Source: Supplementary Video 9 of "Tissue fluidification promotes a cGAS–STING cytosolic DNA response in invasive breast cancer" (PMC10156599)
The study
The authors study how collective cell motion in dense epithelia and breast tumours relates to the mechanics of cells and nuclei and to gene expression. They use mammary epithelial cell lines, mouse xenografts, human tumour sections and patient-derived breast cancer organoids.

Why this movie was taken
It belongs to the part that follows nuclear motion in living human breast cancer organoids embedded in Matrigel. Nuclei are labelled with NucLight (shown in red); nothing else is labelled. No drug or genetic treatment is mentioned for these organoids. Two organoids are shown side by side, with the authors' printed category labels: "Rotating" (left) and "Non Rotating" (right). Describe the motion on each side from the images, not from the labels. Fluorescence time-lapse (3D organoids were filmed by confocal microscopy with a 20x objective), one picture every 15 min over 24 h; no clock is printed. The file has 190 frames but only about 95 distinct ones. Scale bar 15 µm. Whether each view is a projection or a 3D rendering is not stated.

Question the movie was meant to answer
How do the nuclei in each organoid move over a day, both as a whole group and relative to one another?

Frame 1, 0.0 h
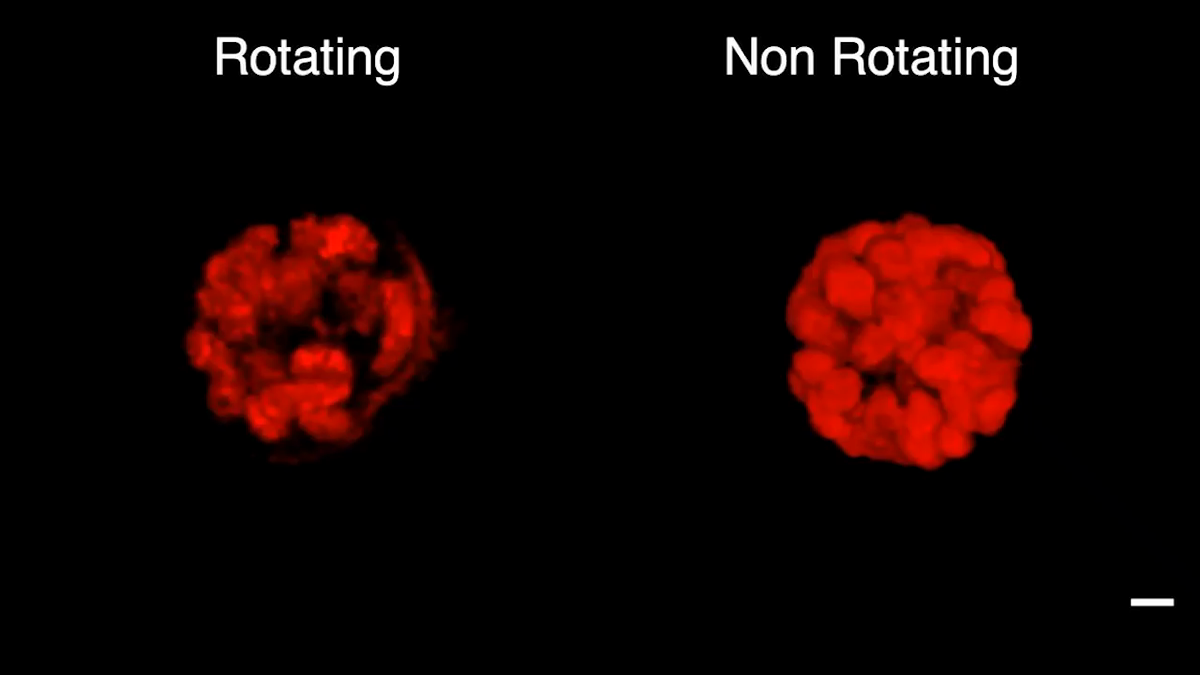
These are two patient-derived breast cancer organoids, balls of tumour epithelial cells embedded in Matrigel, a basement-membrane-like gel. NucLight marks only the nuclei, so the cell bodies, the junctions and the matrix between and around them are unseen. In other epithelial spheroids, cadherin junctions couple neighbouring cells mechanically, while integrins and actomyosin let them pull on the surrounding matrix. If the cells align their traction, the whole ball can turn; if they pull in uncoordinated directions, the forces largely cancel and nuclei may only jiggle or swap neighbours. Following nuclei for a day separates these two kinds of motion: shared turning, and rearrangement within the group.

At the start both organoids are compact, roughly round and similar in size, about 85 µm across. The organoid on the left carries nuclei mainly around its periphery, some stretched along the rim, with a dark, irregular interior. That interior may be a lumen, but unlabelled cells or a view through limited depth would look the same. The organoid on the right shows closely packed, rounded nuclei bulging across its surface, with only a small gap low on the visible face, so its interior is hidden. One time point cannot show whether either is moving.

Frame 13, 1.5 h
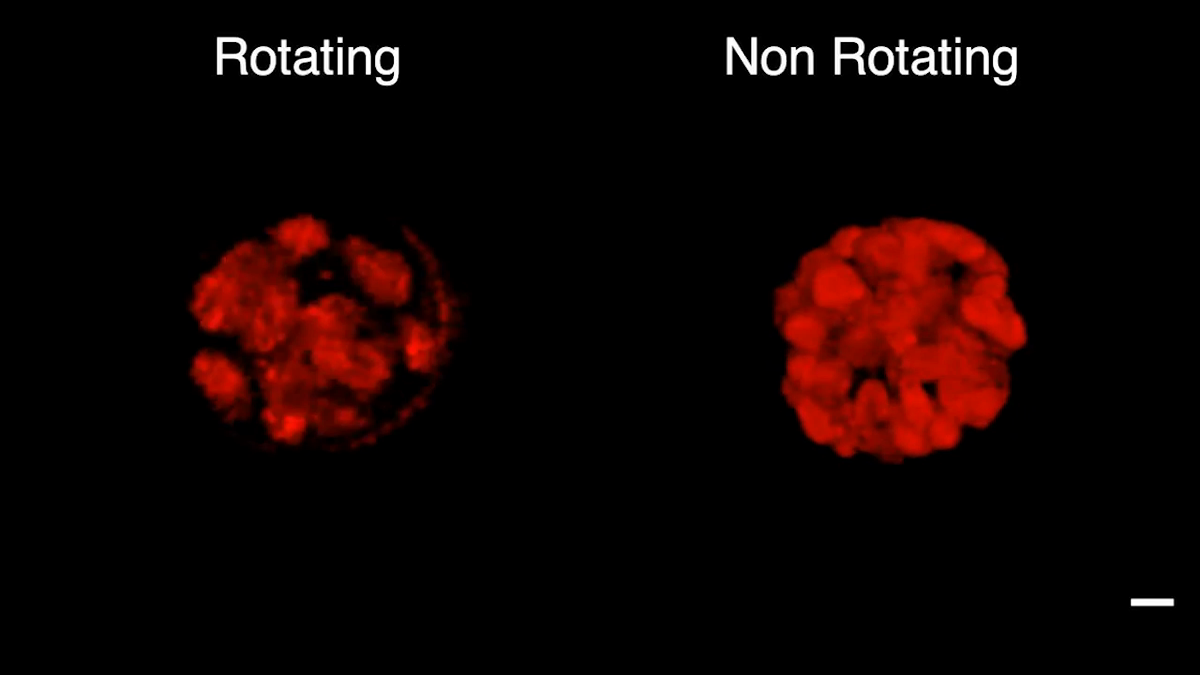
The cells of the left organoid are moving quickly, and their motion looks at least partly shared. Around the first hour, a nucleus at the top and another below the centre both shift toward the right side, by roughly 10–20 µm. Nuclei then occupy the formerly dark middle. This fits a ball turning partly across the line of sight, probably driven by aligned traction on Matrigel or on outer cells. Neighbour arrangements change so much between pictures that rearrangement could contribute too, and one consistent axis is not yet clear. The filled centre weakens the idea of a fixed open lumen, although nuclei passing in front of one would look similar.

The thin outer crescent stays put while nuclei move beside it, so it is probably not part of the moving group; it may be flattened, stationary nuclei or residual label.

In the right organoid most nuclei keep their neighbours, including the large one at upper left. The cluster drifts only a few µm, and gaps newly visible at 1.5 h may reflect small rearrangements or a change in sampled depth.

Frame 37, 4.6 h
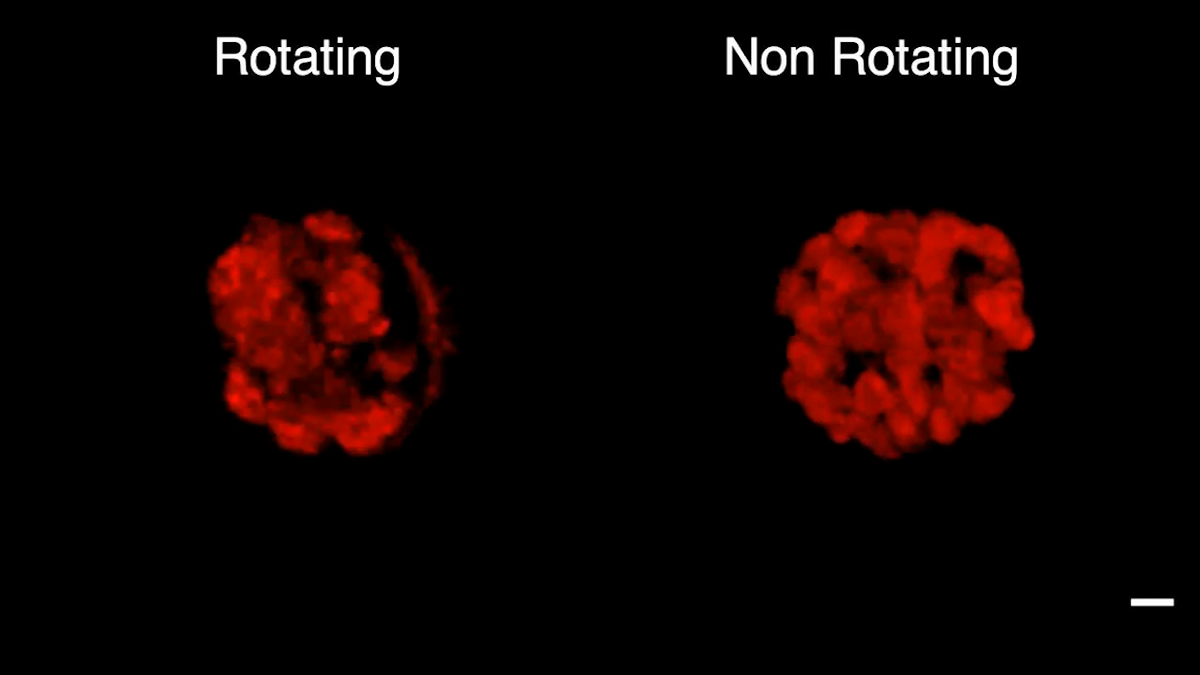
The left organoid's cells keep circulating, but mostly not around the line of sight. Nuclei on the left flank climb toward the top between 1.5 and 2.6 h, while two on the right flank hold their places instead of sliding down. One near the upper right does slide outward and down by about 10 µm between 3.6 and 4.1 h, yet by 4.6 h the rim as a whole slips slightly the other way. Over these three hours its net clockwise turn averages only a few degrees per hour, while nuclei appear and fade in the middle. A ball turning about an axis close to the image plane would look like this, because its cells then pass through the depth viewed. The authors' companion 3D measurement, of what appears to be the same organoid, agrees: it turns at up to about 60° per hour, slowing to half that, with almost none of it about the viewing axis. Slippage between cells may add to the shuffling. The crescent stays beside a dark gap, strengthening the idea that the inner group moves against a static border.

In the right organoid, a bulging pair at the right edge and the nuclei around the lower gaps keep their places for three hours. The upper-right gap widens and the large upper-left nucleus becomes less distinct, suggesting slow local shuffling or reshaping without shared turning, though changing depth or signal could contribute.

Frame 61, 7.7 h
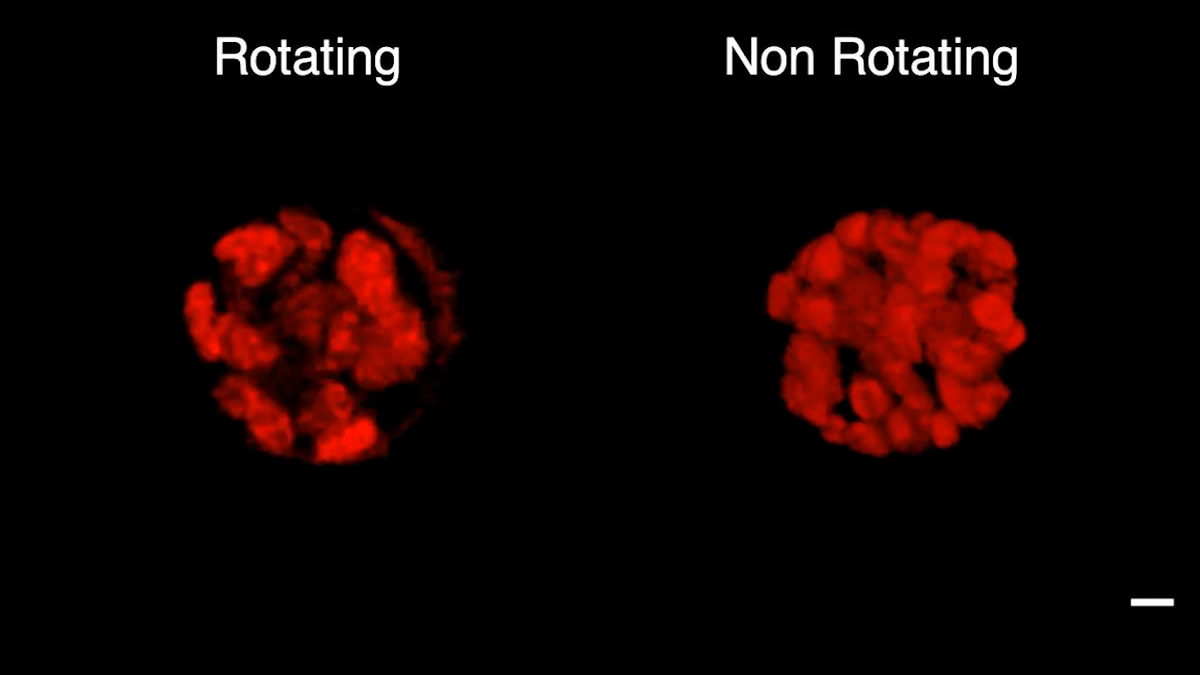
The left organoid's inner cells now begin a clear shared turn. From about 5.4 h the rim moves clockwise, reaching roughly 50–75° per hour between 6.4 and 7.4 h and easing to about 40° per hour by 7.7 h. All flanks take part: nuclei shift up the left flank, leftward along the bottom, and down the right side, the best matches moving 15–20 µm in half an hour. Such coordination fits cells aligning their traction, probably while junctions hold them together. The authors' companion 3D measurement suggests two changes at once: the whole ball speeds up about twofold and its axis swings toward the viewer, so the turn both strengthens and comes into view. The axis stays tilted, which helps explain the changing central nuclei, and clusters separated by wider gaps leave room for slippage. The crescent does not join the turn, but it is not strictly fixed as I said: it shifts sideways by up to about 10 µm around 6.1 h and then returns, perhaps as part of a wobble of the whole organoid.

The right organoid's cells keep their arrangement, including the right-edge pair. A nucleus at the left edge begins to bulge outward and the lower gaps open around one increasingly distinct nucleus, consistent with local adjustment, while the cluster drifts only a few µm.

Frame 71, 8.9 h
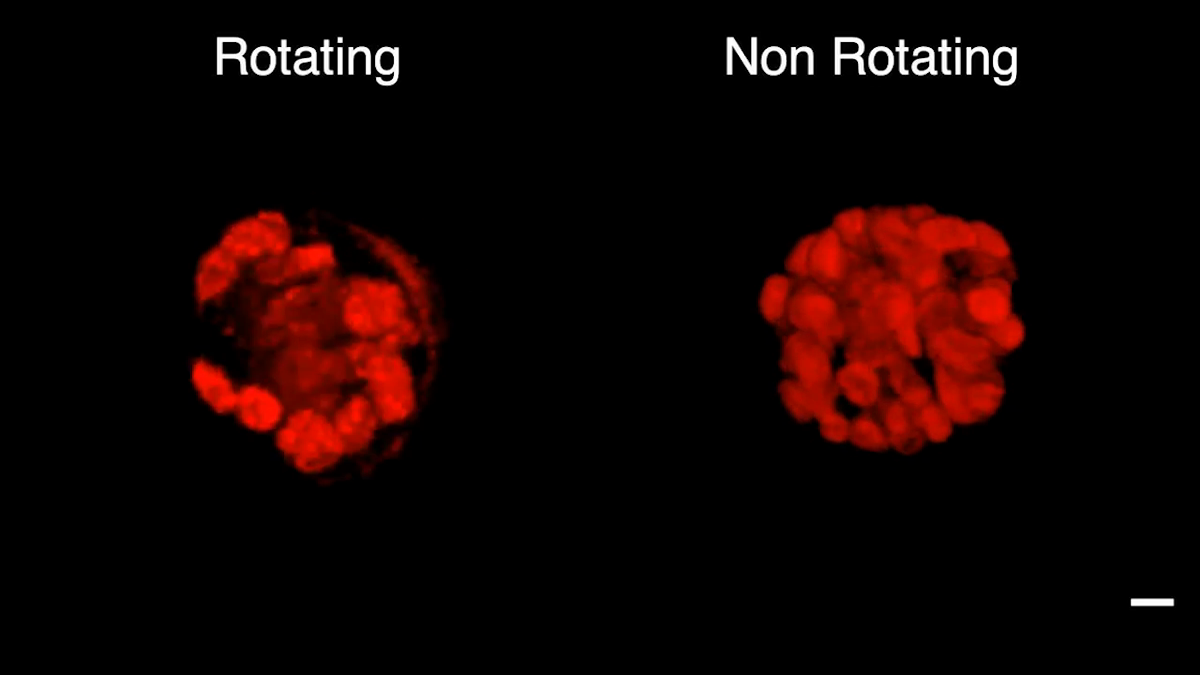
The left organoid's cells sustain the clockwise turn, which makes a tracking coincidence unlikely, but it slows after its peak around 7 h. The rim as a whole turns at about 20–35° per hour, at broadly similar rates on all flanks, as expected if junctions couple cells whose traction is aligned. Some cells run ahead of that average: one elongated nucleus climbs the left flank to the upper left, about 25 µm in an hour, and a nucleus at the bottom moves leftward about 20 µm between 7.7 and 8.3 h, equivalent to roughly 40–50° per hour. Cohesion is incomplete: a gap opens on the left flank by 8.9 h, and dim central nuclei still change, through slippage or an axis tilted to the view. The crescent stays outside the turn.

The right organoid's cells keep their neighbours, including the right-edge pair. The cluster drifts a few µm, and the nucleus beside the lower gaps shifts slightly more, suggesting local adjustment without shared rotation.

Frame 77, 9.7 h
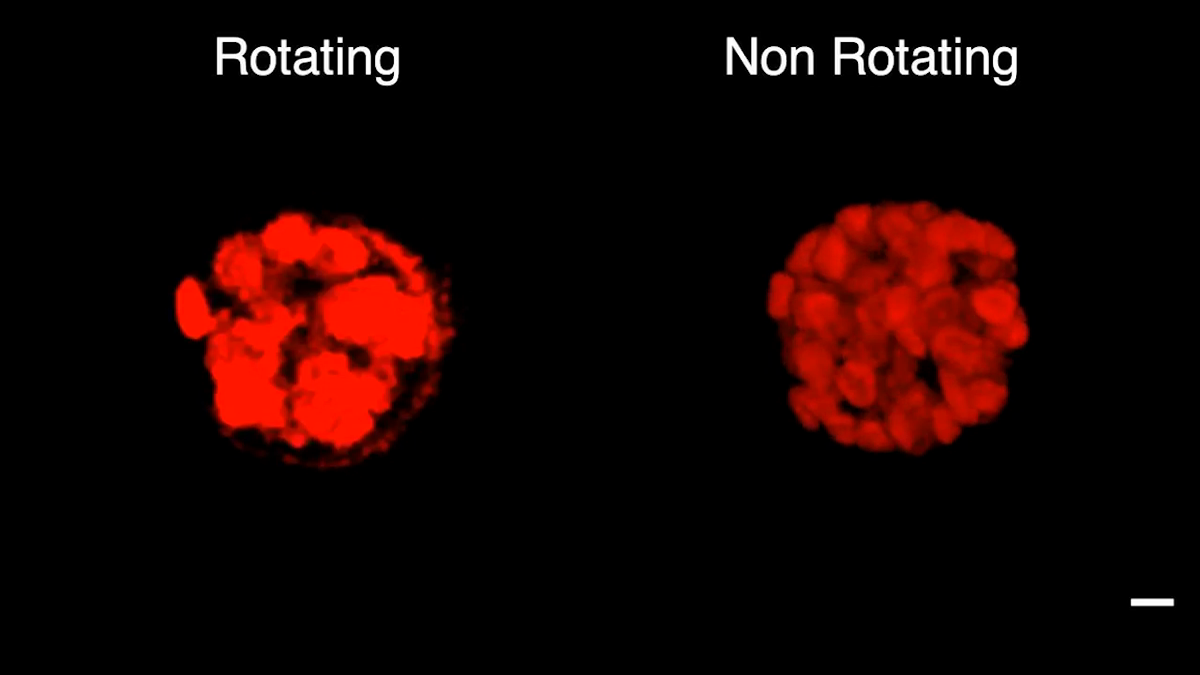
The left organoid's cells keep turning clockwise and pick up speed, from about 30° per hour at 8.9 h to 50–60° per hour by 9.7 h, so whatever aligns their traction is persisting. The elongated nucleus on the left flank climbs about 27 µm in 45 min, in even steps of 8–10 µm, and reorients along the rim as it goes. Nuclei cross the top toward the right, and the bottom group slides left and upward.

The group may not be turning as a rigid ball. The large upper-right nucleus seems to hold its place when a rigid turn should have carried it over 10 µm, and the elongated nucleus pulls away from its rounder neighbour below. Looser coupling, a tilted axis or successive nuclei replacing one another in view could explain this. The abrupt brightening at 9.7 h also reaches the crescent, so the apparent swelling and merging of nuclei is probably saturation. The crescent still sits outside the turn.

The right organoid's cells keep their arrangement through a 2–3 µm drift; its lower gaps partly close, consistent with slight local adjustment or changing depth.

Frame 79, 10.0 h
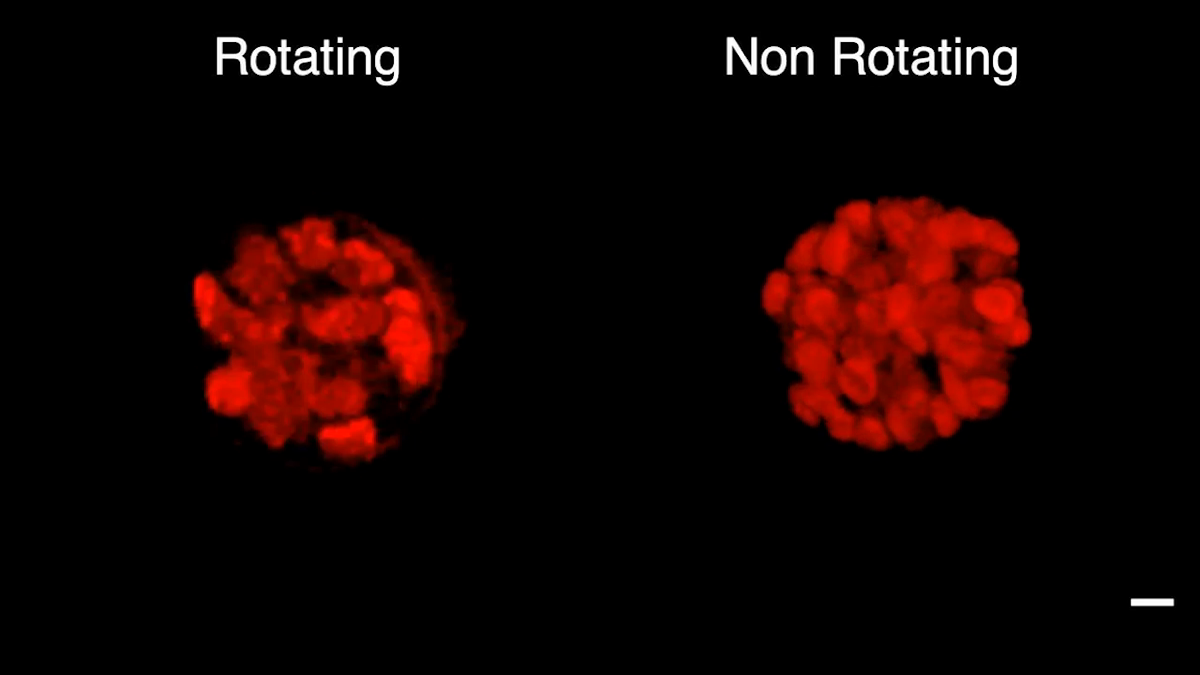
The left organoid's cells keep turning clockwise. The two nuclei at the top travel about 7–10 µm to the right in roughly 15 min, and the elongated one on the upper left advances about 5 µm up and toward the organoid's middle. A sideways shift of about 3 µm, shared by the outer crescent, inflates the top pair's pace; once it is allowed for, the rim turns at about 35° per hour, slower than just before. At the lower left a rounded nucleus now sits slightly farther out, as a leftward slide along the bottom would predict, but its identity is uncertain.

Signal falls back and the merged masses separate again, supporting saturation rather than swelling. The "large upper-right nucleus" of my last note resolves into a central body and elongated nuclei along the right rim, so its apparent stillness was weak evidence against a rigid turn. Uneven displacements still allow slippage or a tilted axis.

The right organoid's cells retain their neighbours, with only 1–2 µm shifts and no shared turning.

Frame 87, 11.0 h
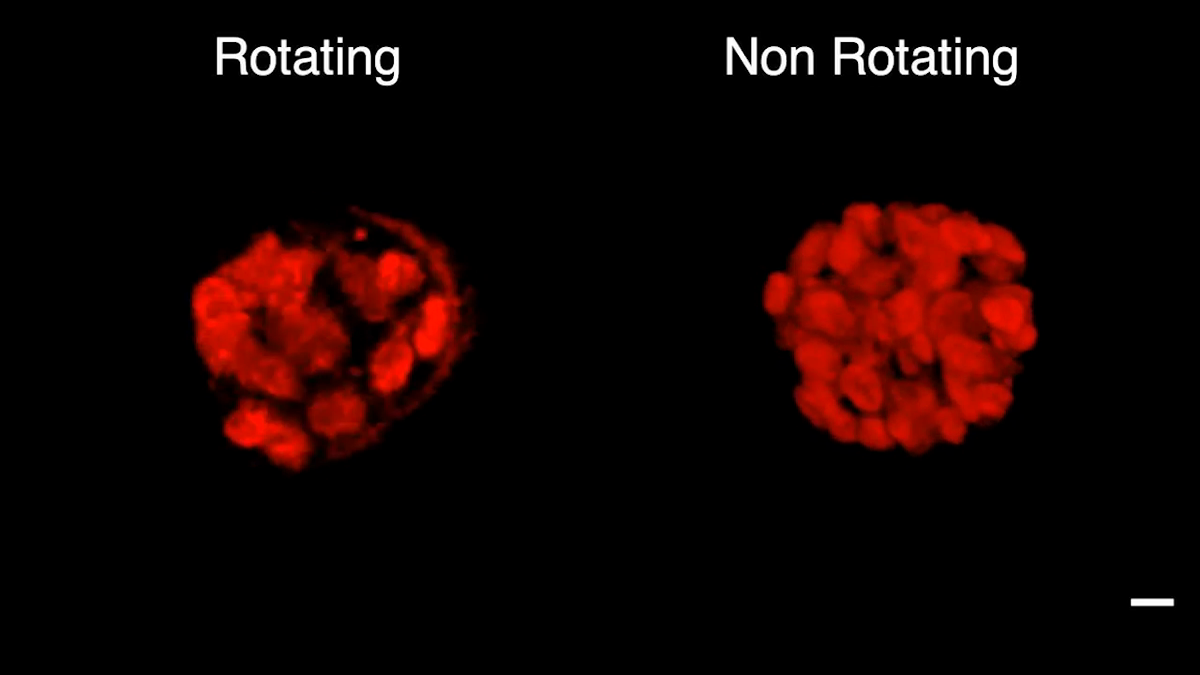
The left organoid's cells keep turning clockwise, and neighbouring cells now travel in file, suggesting they are mechanically coupled. The two nuclei at the top each move about 30 µm over the hour in fairly even steps; one reaches the right rim as the nuclei there slide downward and inward. The bottom nucleus moves a similar distance leftward and appears two-lobed at 11.0 h, more likely two overlapping nuclei than a division. The upper pair turns roughly 55–60° per hour, slightly faster than before, though the chosen centre affects that figure.

A nucleus near the middle shifts about 15–20 µm leftward and upward by 10.5 h. A rigid turn about the viewing axis would barely move it, so this favours a tilted axis or inner cells slipping. The crescent shows as a longer thin arc that drifts only a few µm, supporting a border outside the turn.

The right organoid's cells keep their neighbours. Shifts of about 1–4 µm and a narrowing lower gap suggest local adjustment or changing depth.

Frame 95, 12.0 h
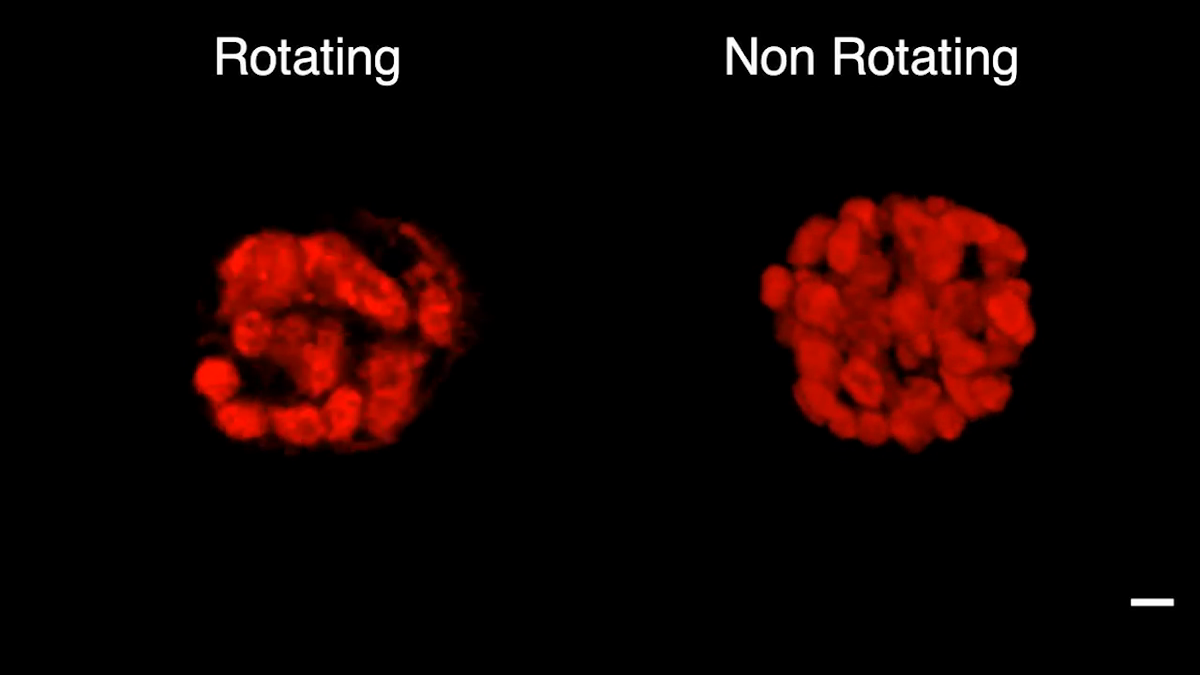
The left organoid's cells keep turning clockwise, more slowly but nearly evenly around the rim, suggesting they are well coupled. Three bottom nuclei travel in file leftward, the leading two also climbing, by about 13–20 µm over the hour, and nuclei on the right rim slide down and inward by about 20–25 µm. All flanks then turn at roughly 30° per hour, down from about 40° in the previous hour. Only the leading end of the upper group looks faster, sweeping toward the right rim from 11.4 h and closing the gap ahead; those cells may slip past slower ones, or rise into view as a tilted axis carries them round. The two-lobed body at the bottom separates into two full-sized nuclei, favouring overlap at 11.0 h over division. Central nuclei rearrange and a dark gap opens among them, while the crescent stays outside the turn.

The right organoid's cells keep their neighbours through 1–3 µm shifts. A widening upper-right gap suggests slow local adjustment, or changing depth, without shared turning.

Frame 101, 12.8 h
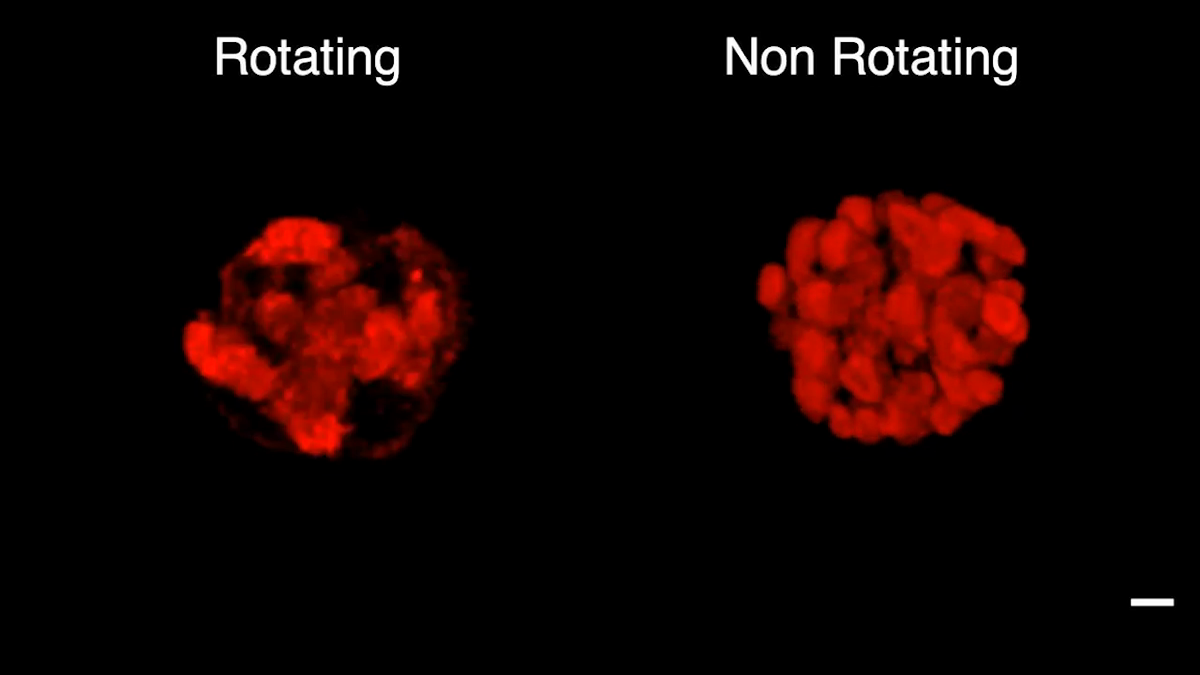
The left organoid's cells keep turning clockwise, but unevenly. In the file climbing the lower left, the leading cell covers about 14 µm in 45 min and a follower about 24 µm, so they bunch up. That suggests cells push or pull on neighbours that can still slip, though a path tilted toward the viewer would also look slower. The upper nuclei shift about 13 µm toward the right, and the group ahead slides about 19 µm down inside the right flank. The bottom group moves leftward, leaving a dark gap at lower right that the cells behind have not filled.

The elongated nucleus on the right rim barely moves while others pass it. It probably belongs to the static border, so I was wrong to include the whole right rim in the turn. Faint arcs now outline the left and lower sides too, perhaps a thin shell around the moving cells.

The right organoid's cells drift 1–3 µm together and keep their neighbours. A gap opening beside the right-edge pair suggests local adjustment or changing depth.

